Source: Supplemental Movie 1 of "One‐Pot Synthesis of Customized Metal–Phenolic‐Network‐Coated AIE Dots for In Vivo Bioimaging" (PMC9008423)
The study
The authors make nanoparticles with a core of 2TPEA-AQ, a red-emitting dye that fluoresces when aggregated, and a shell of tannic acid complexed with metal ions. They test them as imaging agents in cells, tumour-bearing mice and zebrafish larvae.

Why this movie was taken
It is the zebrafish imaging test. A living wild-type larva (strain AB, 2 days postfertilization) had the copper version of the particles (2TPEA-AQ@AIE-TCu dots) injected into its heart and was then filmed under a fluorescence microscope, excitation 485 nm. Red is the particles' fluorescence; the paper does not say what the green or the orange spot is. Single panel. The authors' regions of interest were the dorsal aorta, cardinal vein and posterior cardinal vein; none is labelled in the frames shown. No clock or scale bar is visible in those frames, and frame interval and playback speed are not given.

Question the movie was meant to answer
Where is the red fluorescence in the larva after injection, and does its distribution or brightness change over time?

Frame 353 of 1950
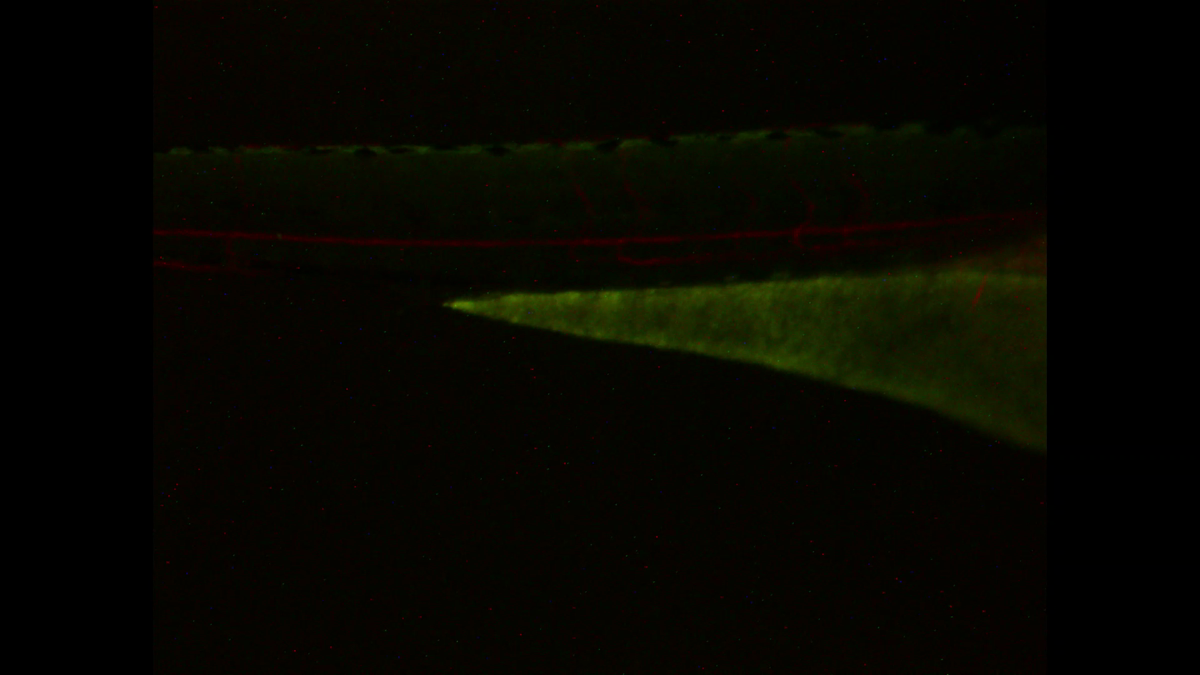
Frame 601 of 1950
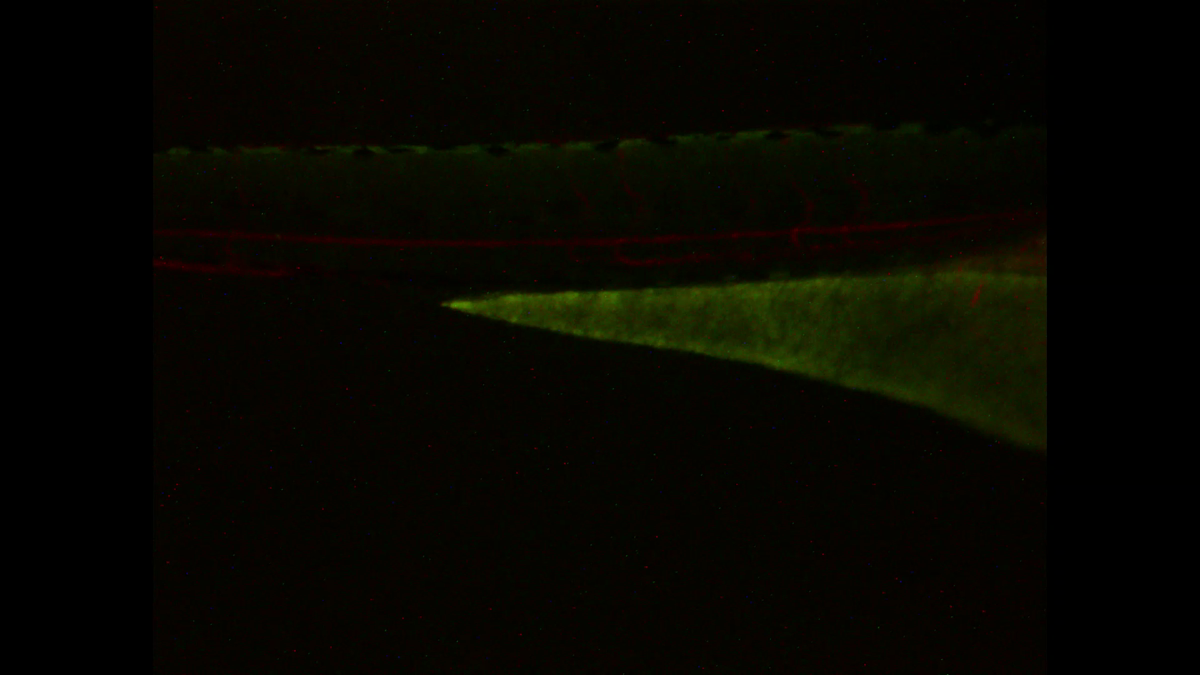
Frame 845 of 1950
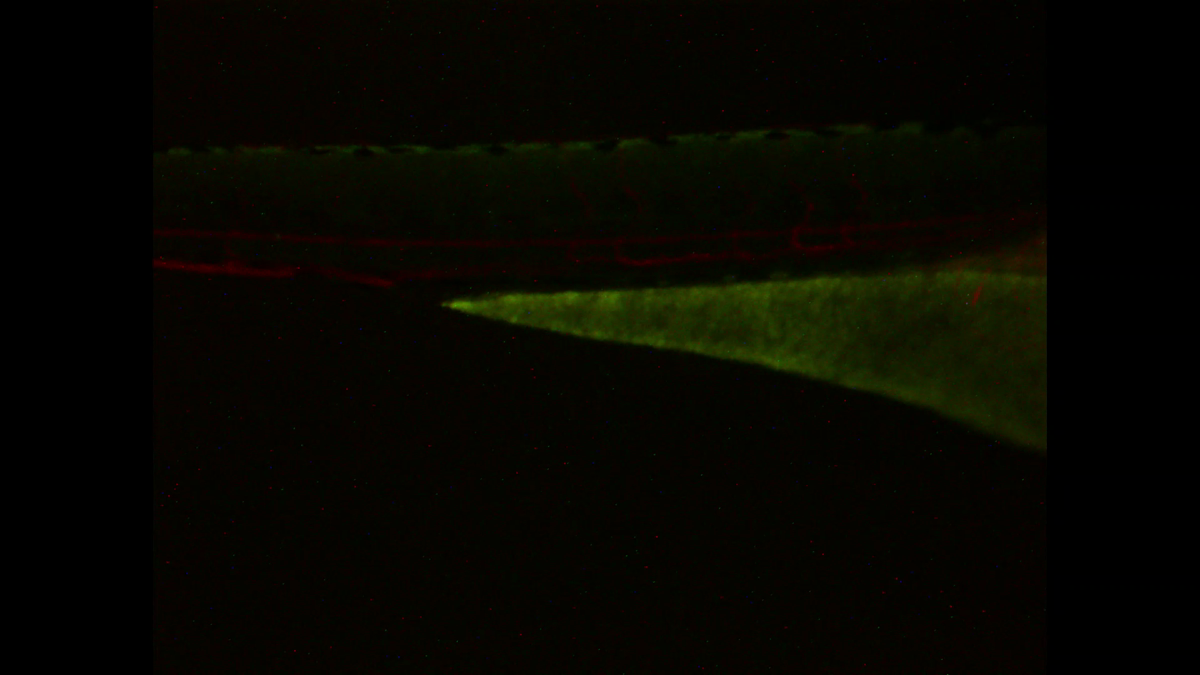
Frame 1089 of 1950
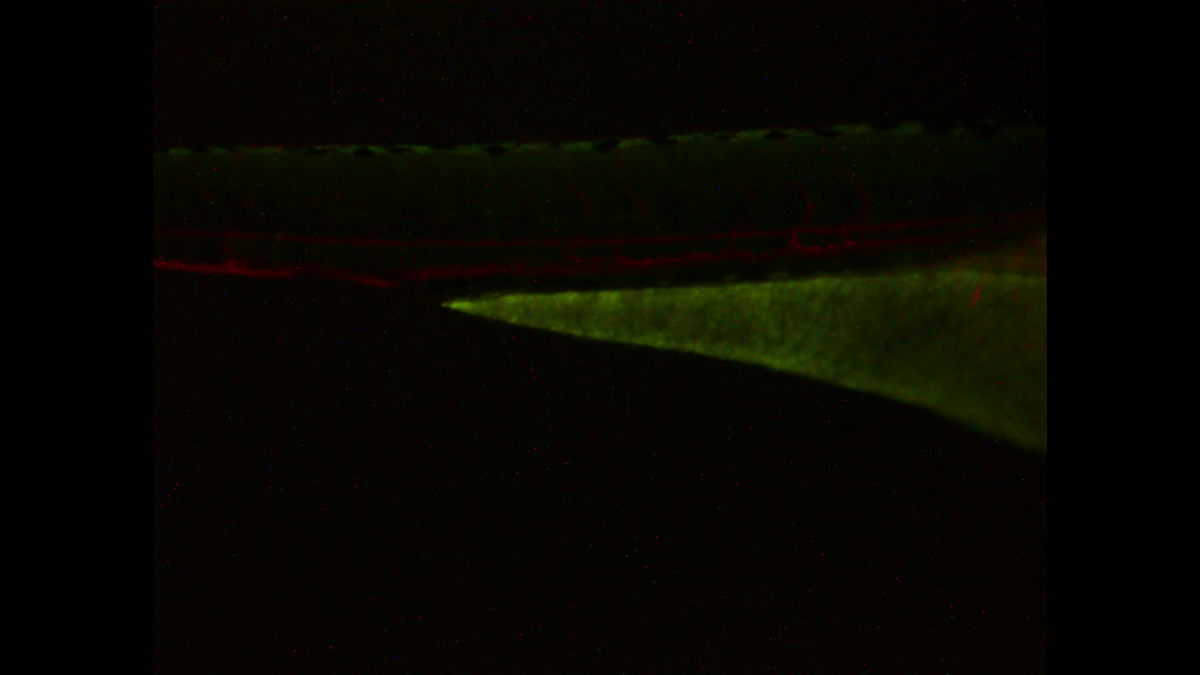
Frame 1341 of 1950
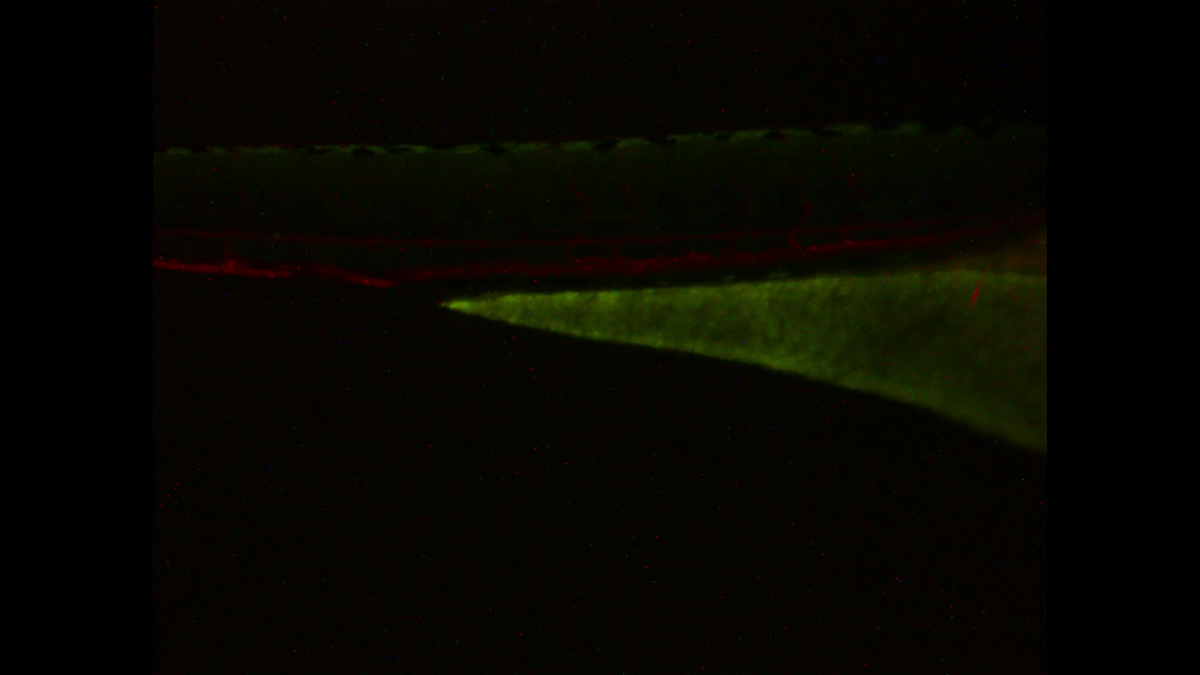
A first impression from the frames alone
The vein ends brighter than the aorta was ever seen to be. The vein fills in order from the tail, which shows transport. However, the notes measure its final signal above the best-focused aortic peak. Simple carriage of aortic blood into the vein should not raise dot concentration above what the aorta delivered. Possible causes are a wider lumen giving a longer light path, a richer bolus that passed before frame 1, loss of plasma concentrating the dots, aggregation changing dye emission, or capture by venous endothelium. The last is plausible because scavenger endothelium of the caudal vein takes up nanoparticles in other zebrafish work (PMC9665412). The tail stretch dimming by about a tenth late on argues against purely permanent capture. Transport and partial retention may act together.

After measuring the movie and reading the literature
Vein outshines aorta, probably because it is wider
In the one injected zebrafish larva filmed, the tail vein does end brighter than the main artery ever looked, but it is also wider and was already brighter when filming began, so the excess does not require the vein to concentrate or capture particles, although some capture in the tail could not be ruled out.

Two limits come first. The deciding test, dots against an inert tracer inside a marked vessel wall, cannot be run here. The test I could run for capture was inconclusive: the tail vein's front advances at 0.29-0.40 px per frame while streaks behind it mostly move at 0.57-0.77. That lag is what partial capture might give, although a slow layer near the wall or a branching tail bed could too. My earlier statement that the two speeds match is withdrawn.

What is seen, in one larva: the tail vein reaches a net red peak of 46 against 28.5 for the aorta at its best, and 14 of 14 tail blocks beat that value. The trunk posterior cardinal vein stays below it at frames 1150-1400 and ends 1.2 times above. Settings were steady. The paper already says particles 'converged in the vein to emit strong fluorescence', and Figure 6 shows it.

What is inferred: a widefield image shows concentration multiplied by depth, and the vein is wider, 7.9 px in the tail and about 11.5 in the trunk against 5.7. Correcting integrated signal for squared width gives a trunk concentration below the aorta's in 19 of 19 blocks at every blur tried. The tail is near parity: median 1.13, 0.95 or 0.75 for blur of 0, 3 or 4 px, with 10, 5 or 1 of 14 blocks above one. Blur is assumed and lumens are taken as round. Slower venous flow (about 0.6 against 1.5-1.7 px per frame) also fits a wider bed.

Timing helps. In frames 1-49 the tail vein already exceeds the aorta in 14 of 15 peak fits and 15 of 15 integrated fits, so much of the excess predates the main window. The aorta seen later is not the only source of the venous blood.

Against this reading, besides the front: x362-392 is too bright for its width (implied 1.64 to 1.29), beside a dip that is too dim. Medians of integrated signal are similar across stretches, which suggests depth or focus, but single blocks scatter from 126 to 795. The signal in view doubles, and my inflow estimate does not fully cover the vein's gain.

Scavenger endothelium is known to take up nanoparticles in this vein at one hour (PMC9665412). The tail's 14% late fall argues against purely permanent capture, as the first reader said; partial capture stays possible. Near-simultaneous aortic dimming around frame 781 hints at flow changes, cause untested.

Verdict: carriage into a wider vein explains most of the excess, about 70%; capture as a minor contributor about 25-30%. Low interest.

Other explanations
1. Capture by venous scavenger endothelium: main cause about 8%; minor contributor about 25-30%. For: stabilin-2 endothelium of this vein takes up nanoparticles (PMC9665412), with anionic ones cited as sequestered in well under 1 h; negative charge stated for these dots; tail front slower than streaks and x362-392 excess. Against: 14% late fall in the tail, trunk signal below the aorta per lumen area in 19 of 19 blocks, trunk front (0.76-1.26 px/frame) not slower than trunk streaks (0.42-0.75, weak correlation). The trunk front coincides with a flow change near frame 781, so that comparison is weak too.
2. Richer bolus before frame 1: contributor, about 40%. For: tail already bright at frame 1, aorta falls steadily. The aorta before frame 1 was not filmed.
3. Focus: contributor, about 30%. Aorta FWHM stays about 5.5-6.5 px in most later fits while fading, so defocus is not the main cause of its fade; the vein's depth is unknown.
4. Redistribution as flow changes (artery emptying, vein distending): about 15%. Four of six aortic stretches (x450-980) drop together near frame 781; vein stretches step near 781 and 1450. Cause untested.
5. Plasma loss or changed dye emission: under 5%, untested.
6. Gain drift: excluded as main cause (yolk red +7%).

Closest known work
Nearest: PMC9008423 (source; opened, passages and Figure 6): same larva, same qualitative outcome. Left as new: only the numbers (widths, speeds, lumen-corrected ratio), which make it look ordinary.
PMC9665412 (opened, passages): squaramide nanoparticles localise to caudal vein endothelium through Stab2 at 1 h; differs in particle, in reporters and mutants used, and in time scale (1 h versus about 1 min).
PMC5876619 (its ref 5): could not be opened.
PMC1955438 (opened, passages): linescan velocimetry of blood cells in the embryonic aorta; same idea as streak tracking, no nanoparticles.
PMC10721208 (opened, passages): 2 dpf trunk flow model with caudal artery and vein; no tracer retention in the passages read.
My searches found no paper measuring lumen-corrected artery-to-vein tracer brightness in this setting.

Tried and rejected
My first draft said the tail front moves at about streak speed. A regression test did not support that (0.29-0.40 versus mostly 0.57-0.77), so I withdraw it. Streak speeds depend on filtering: the shortest filter gave 0.17 in some fits, with correlations of 0.1-0.3; better correlations (about 0.5) use the widest filter, which may include the front's own ramp.
Gain drift, duplicates, drift and saturation do not explain the tail excess. Intersegmental vessels failed as a blur standard (FWHM 7.5 px, wider than the aorta), so blur is assumed. Slant-sum speed gave nan for the tail. Later lagged-correlation windows gave inconsistent signs.
Mass ledger: aorta plus vein signal in view doubles, 181k to 358k, which could look like concentration, but blood enters from the unseen tail. My estimate of aortic export, about 220k, is below the vein's gain of about 279k; preload and intersegmental flow could cover the gap, but this was not measured. Not decisive.

